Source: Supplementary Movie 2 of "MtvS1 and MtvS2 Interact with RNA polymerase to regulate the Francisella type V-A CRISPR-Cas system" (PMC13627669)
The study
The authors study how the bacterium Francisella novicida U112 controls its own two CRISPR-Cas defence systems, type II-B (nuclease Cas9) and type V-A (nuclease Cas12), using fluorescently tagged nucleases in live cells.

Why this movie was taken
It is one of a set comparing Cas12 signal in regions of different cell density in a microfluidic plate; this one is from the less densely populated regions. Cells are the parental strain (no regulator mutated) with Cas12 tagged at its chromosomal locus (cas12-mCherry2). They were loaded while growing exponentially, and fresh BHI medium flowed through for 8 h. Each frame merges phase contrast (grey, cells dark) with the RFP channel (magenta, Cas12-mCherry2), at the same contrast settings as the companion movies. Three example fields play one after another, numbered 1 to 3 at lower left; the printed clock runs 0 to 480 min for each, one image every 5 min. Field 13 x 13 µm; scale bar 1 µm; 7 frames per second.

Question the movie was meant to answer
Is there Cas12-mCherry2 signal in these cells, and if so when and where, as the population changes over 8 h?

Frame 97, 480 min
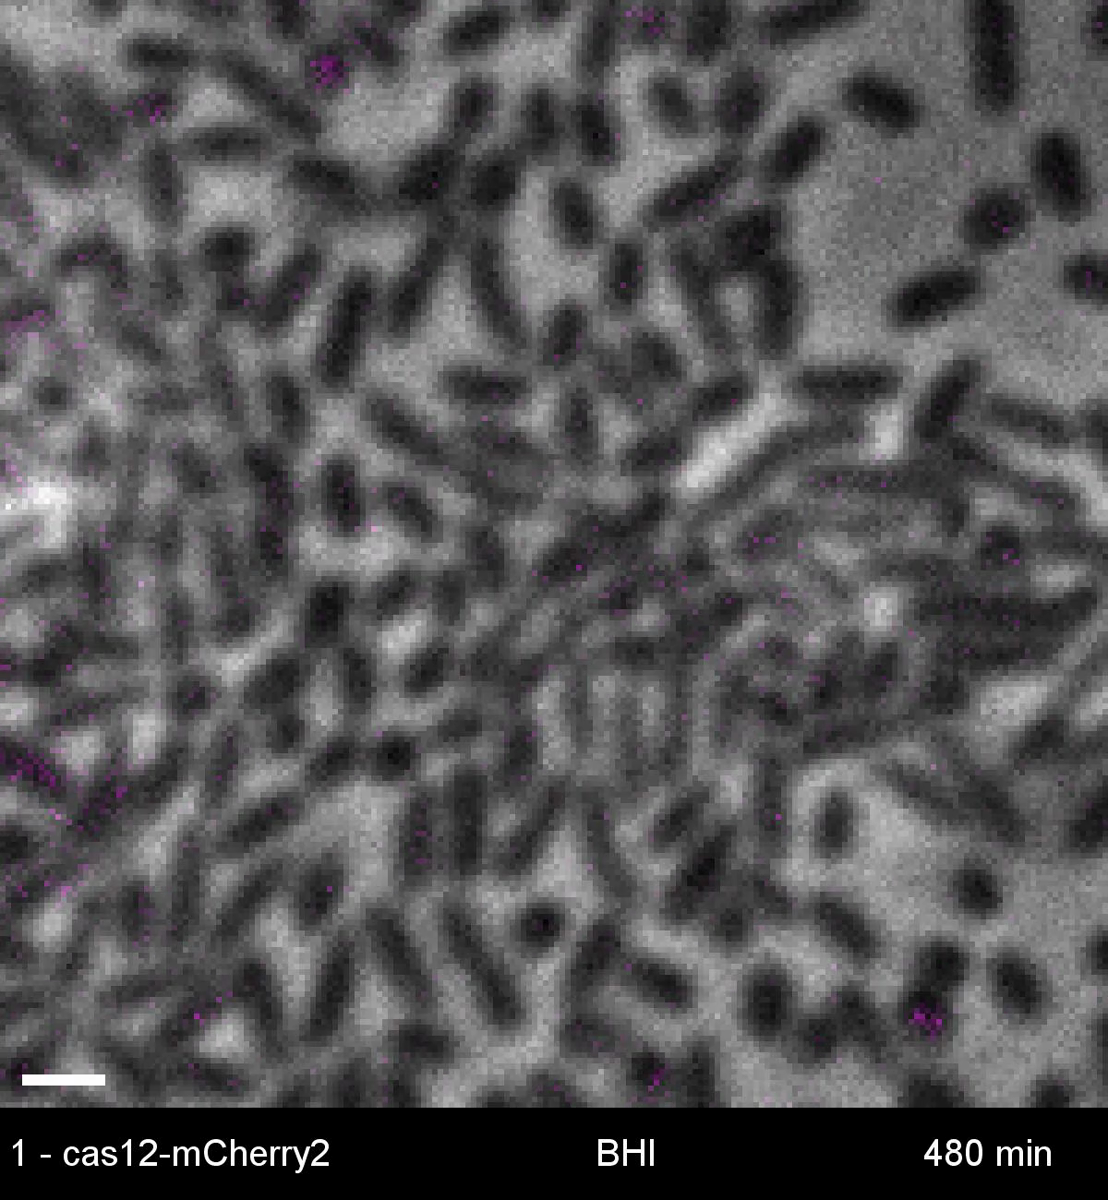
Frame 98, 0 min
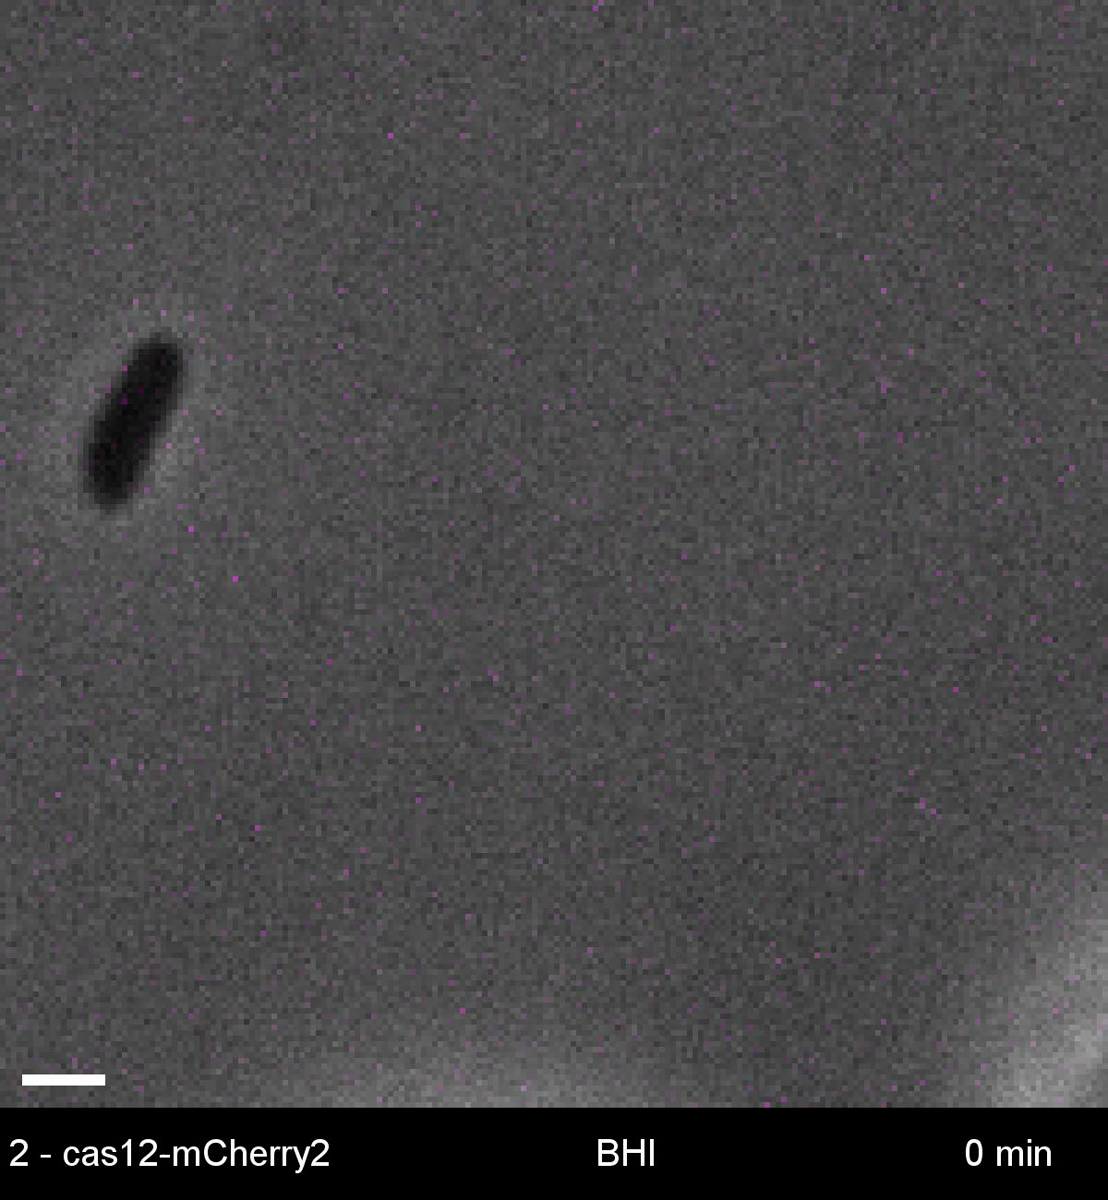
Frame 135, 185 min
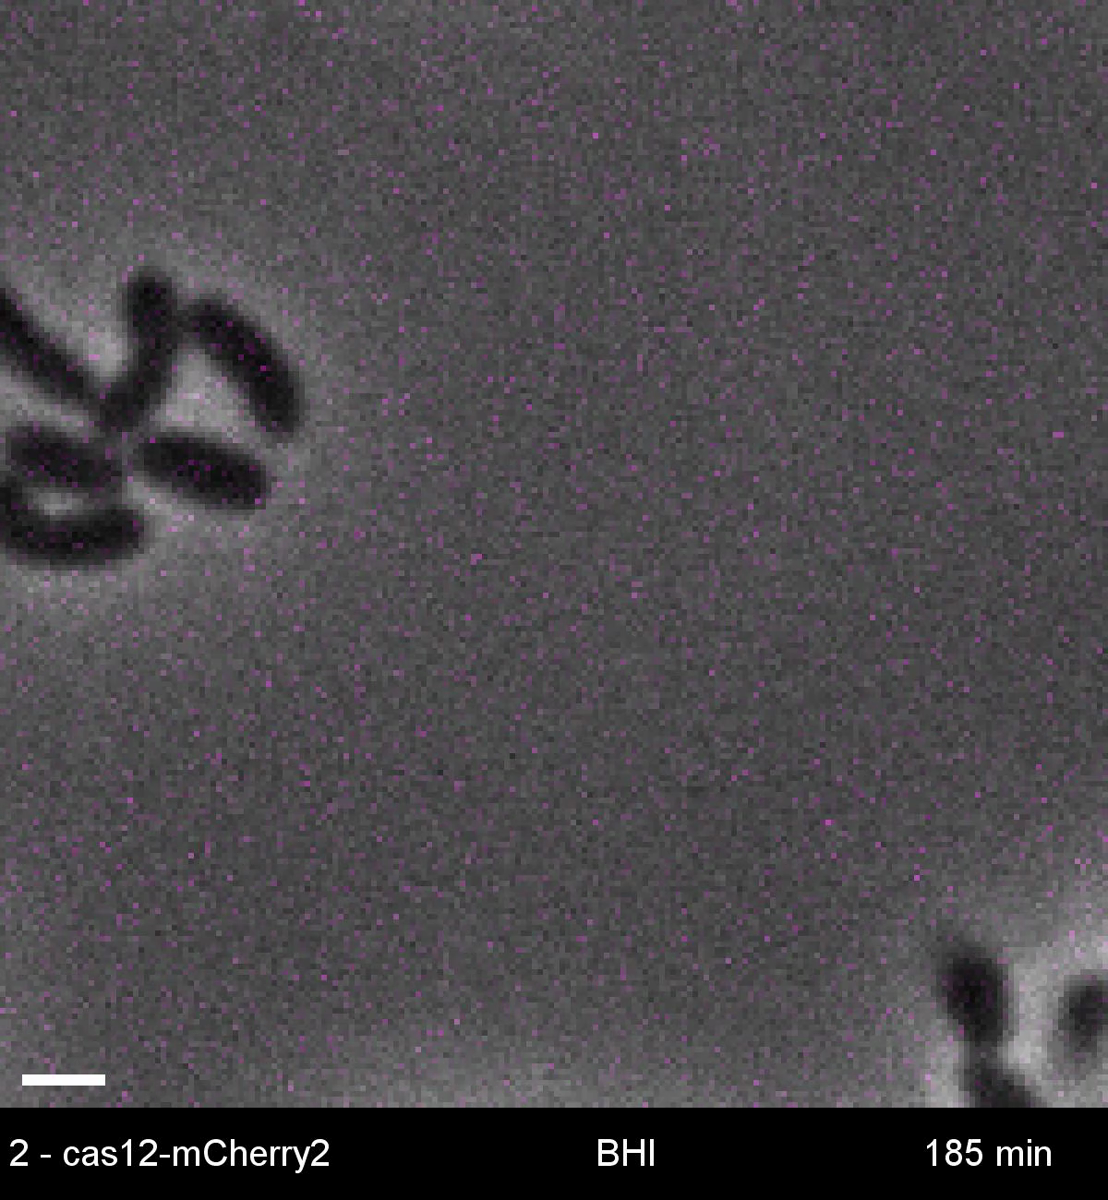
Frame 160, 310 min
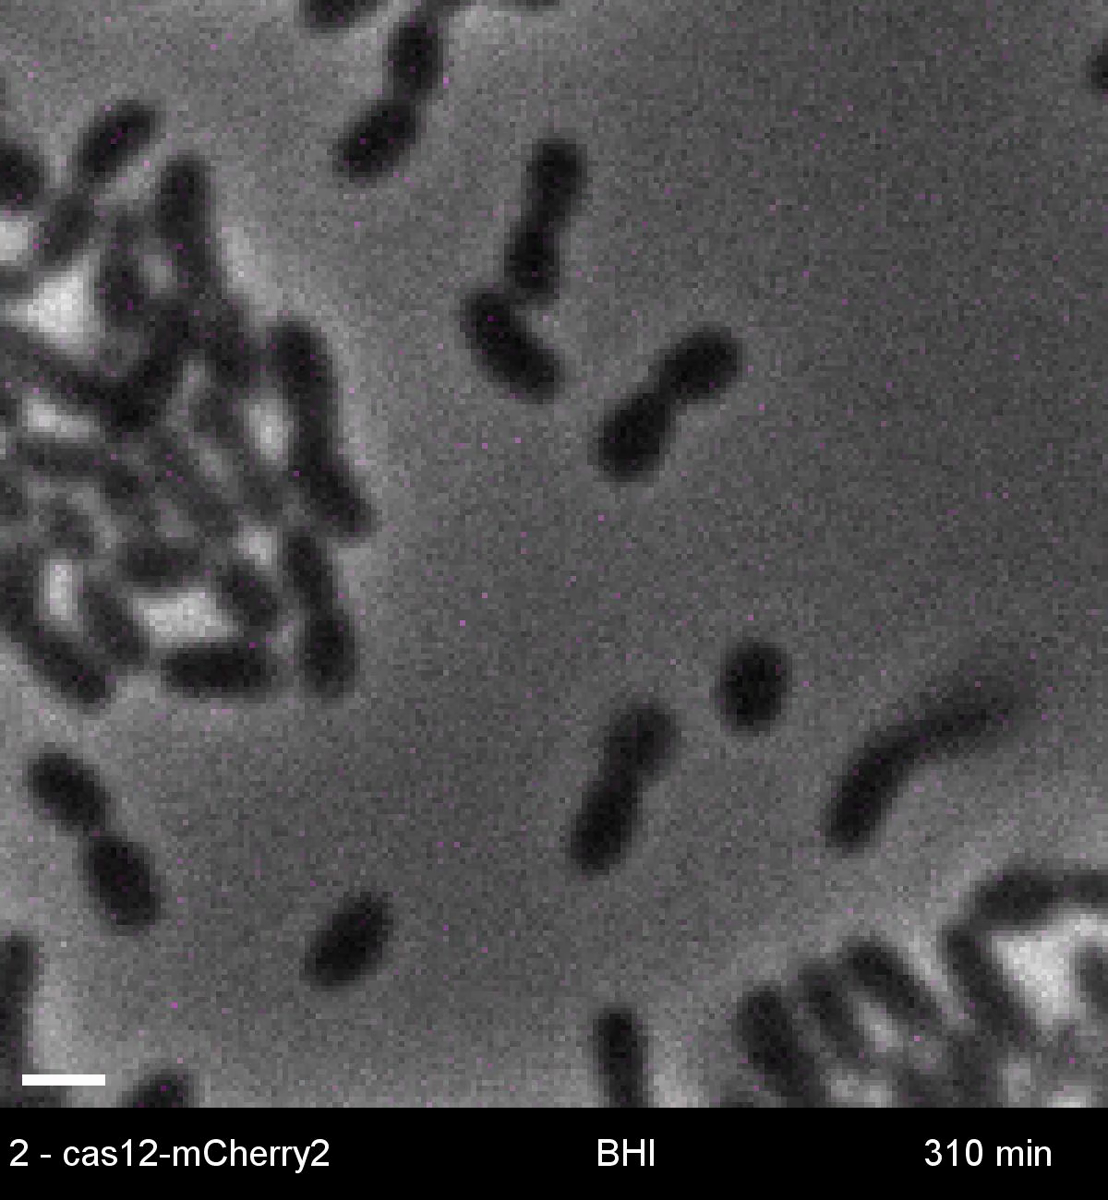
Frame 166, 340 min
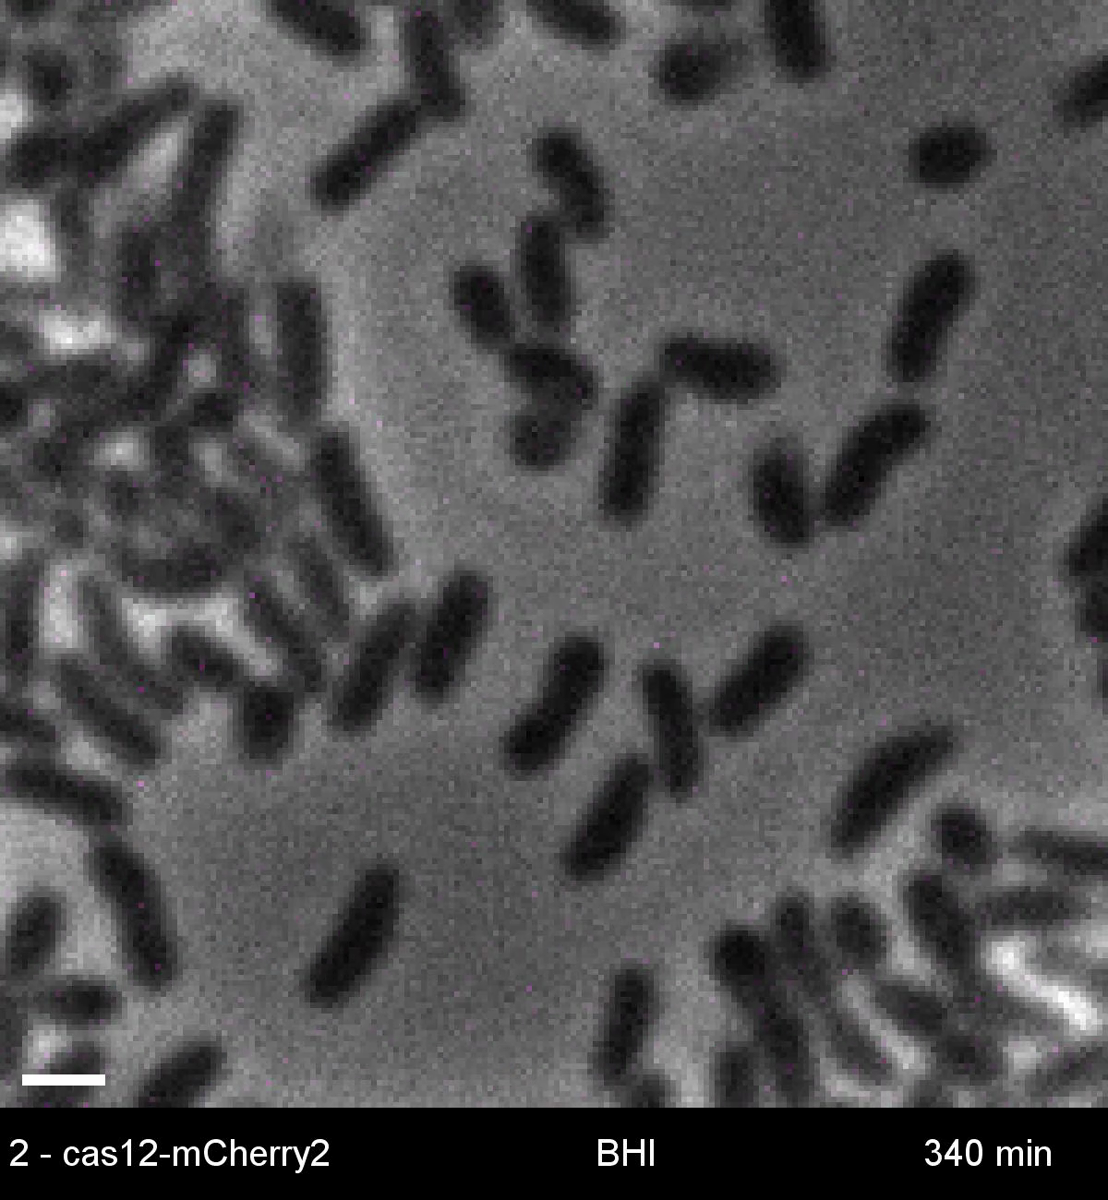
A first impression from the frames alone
Neighbouring cells in nearly the same medium differ in Cas12. Seen: only a scattered minority is marked by 480 min, while touching or nearby cells of similar size stay dark, and some marks recur in the same cells. A uniform density or depletion signal would predict a more even rise. Inference: noisy expression near a threshold, different growth histories, or different origins. A population with only some well-armed cells could spread the cost of nuclease and the risk of self-targeting, but this is a guess. The signal is close to noise.

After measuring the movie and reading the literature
Touching sister bacteria can differ in Cas12
Neighbouring Francisella cells carry clearly different amounts of the defence enzyme Cas12, and in the one four-cell group that could be followed through division, both pairs of apparent sisters ended up unequal in the same medium.

What could not be tested comes first: no untagged strain, second colour or raw intensities were available; the mutant movies are black even in empty background; Movie 2 lineages were not tracked.

Francisella novicida makes more Cas12 when crowded or in spent medium. The paper calls sparse regions non-expressing. The first reader saw scattered magenta cells late in this movie.

The marks are real. They persist from 445 to 480 min (map correlation 0.89-0.93) and repeat between odd and even frames (r at least 0.95, 268 cells). Spread between cells is three to four times measurement error.

'Only a minority' needs correcting. Ten of 268 cells are strongly marked, but the display hides weak signal. With that modelled, cells form a broad, right-skewed distribution, and the average cell rises above background from about 330 min. Two Gaussians fit somewhat better than one, so two classes are not excluded. Some late rise may be refocusing.

Ordinary effects add contrast in Movie 2. Bright cells are rounder, and upright rods would stack their light; the round-to-rod ratio of 1.8 is about what that predicts. At least two bright cells arrived late. Dense patches are brighter, though local signal explains at most 20 % of variance. At least one resident rod brightened beside a darker neighbour.

Movie 5 is the cleaner test, with spent medium flowing over tiny groups. In one quartet of matched size and shape, levels were 36.1, 31.2, 11.7 and 2.8. Two divisions are visible, and by my reading both sister pairs, 2 of 2, ended unequal. One other touching pair was unequal (29.9 v 3.3), the third similar (29.7 v 22.2). Two of eight cells stayed at or below 6.4 throughout.

Against a simple switch, the same promoter on a plasmid left none of nine segments dark. One dark cell is larger and misshapen, and one bright cell stayed round and lit in fresh medium, so health may play a part.

What is seen is unequal tagged protein. Its cause - transcription, translation, partition or maturation - and any benefit are untested.

The authors' pictures contain the effect: Fig. 4e, seen in the review file, shows dark cells beside bright ones, not discussed in passages I read. Main figures were not offered. The nearest opened paper measured unequal Cascade in E. coli under artificial induction. What remains new is a small case in native Cas12. Tracking hundreds of sister pairs in raw data with a second colour would decide it.

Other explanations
For the clearest Movie 2 marks (own explanation 0.5): (1) Immigrants from denser areas, 0.25: at least two bright cells arrive late; not an account of the resident rod or Movie 5. (2) Upright rods that look round and stack light, 0.15: round v rod medians 6.4 v 3.5, 90th percentiles 19.8 v 10.7, a ratio of 1.8, about what stacking would give. Against: the brightest cells also rank high in integrated signal, 2.4-9.1 times the median, but some fall only at the 75-86th percentile, so geometry does carry part. (3) Threshold on one narrow distribution, dead autofluorescent cells and refocusing together, 0.1: most cells are indeed hidden by clipping, but clipping cannot create a 25-30 unit tail. Dead cells not excluded in Movie 2. In Movie 5 the quartet's two bright cells dim and change shape in fresh medium, but the bright lower cell of field 3 stays round and lit at 355 min, so it may be arrested or dead. (4) Noise or compression: excluded by persistence and odd/even r. (5) Local density: dense patches are brighter, as the paper says; other-cell signal explains R2 0.01, 0.20, 0.15, significant in fields 2 and 3.

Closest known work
Nearest opened: PMC10561596 (passages): E. coli type I-E, single-cell lineages, quantifies stochastic variation of tagged Cascade and its effect on clearance. Same: unequal effector amount per cell. Differs: arabinose/IPTG-driven type I. What is left as new: unequal native, spent-medium-induced Cas12 between touching and apparent sister cells (2 of 2 pairs). PMC5179492 (opened, keyword passages): quorum sensing raises three CRISPR systems in Serratia; no single-cell expression passage found. PMC13627669 (source, opened in passages): induction via MtvS1; variation shown in pictures but not discussed in passages read. Abstracts only: PMC9239169 (graded and bimodal quorum responses), PMC13458059 (single-cell agr), PMC4138020 and PMC5292716 (bistability, bet-hedging in other systems).

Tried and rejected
Noise-only reading (rejected). Clean on/off classes (not established; two-Gaussian BIC is better but also expected from skew; the log-scale mixture is an artefact of clipping at 1). Density as full explanation (R2 at most 0.20). Mutant movies as floor (clipped). Automatic arrival detection by phase correlation: ambiguous in crowds. Nearest-neighbour clustering: 0.10, 0.37, 0.21 v 95% null 0.24, 0.21, 0.21, so clear only in field 2. First segmentation script stopped on an error and was redone.

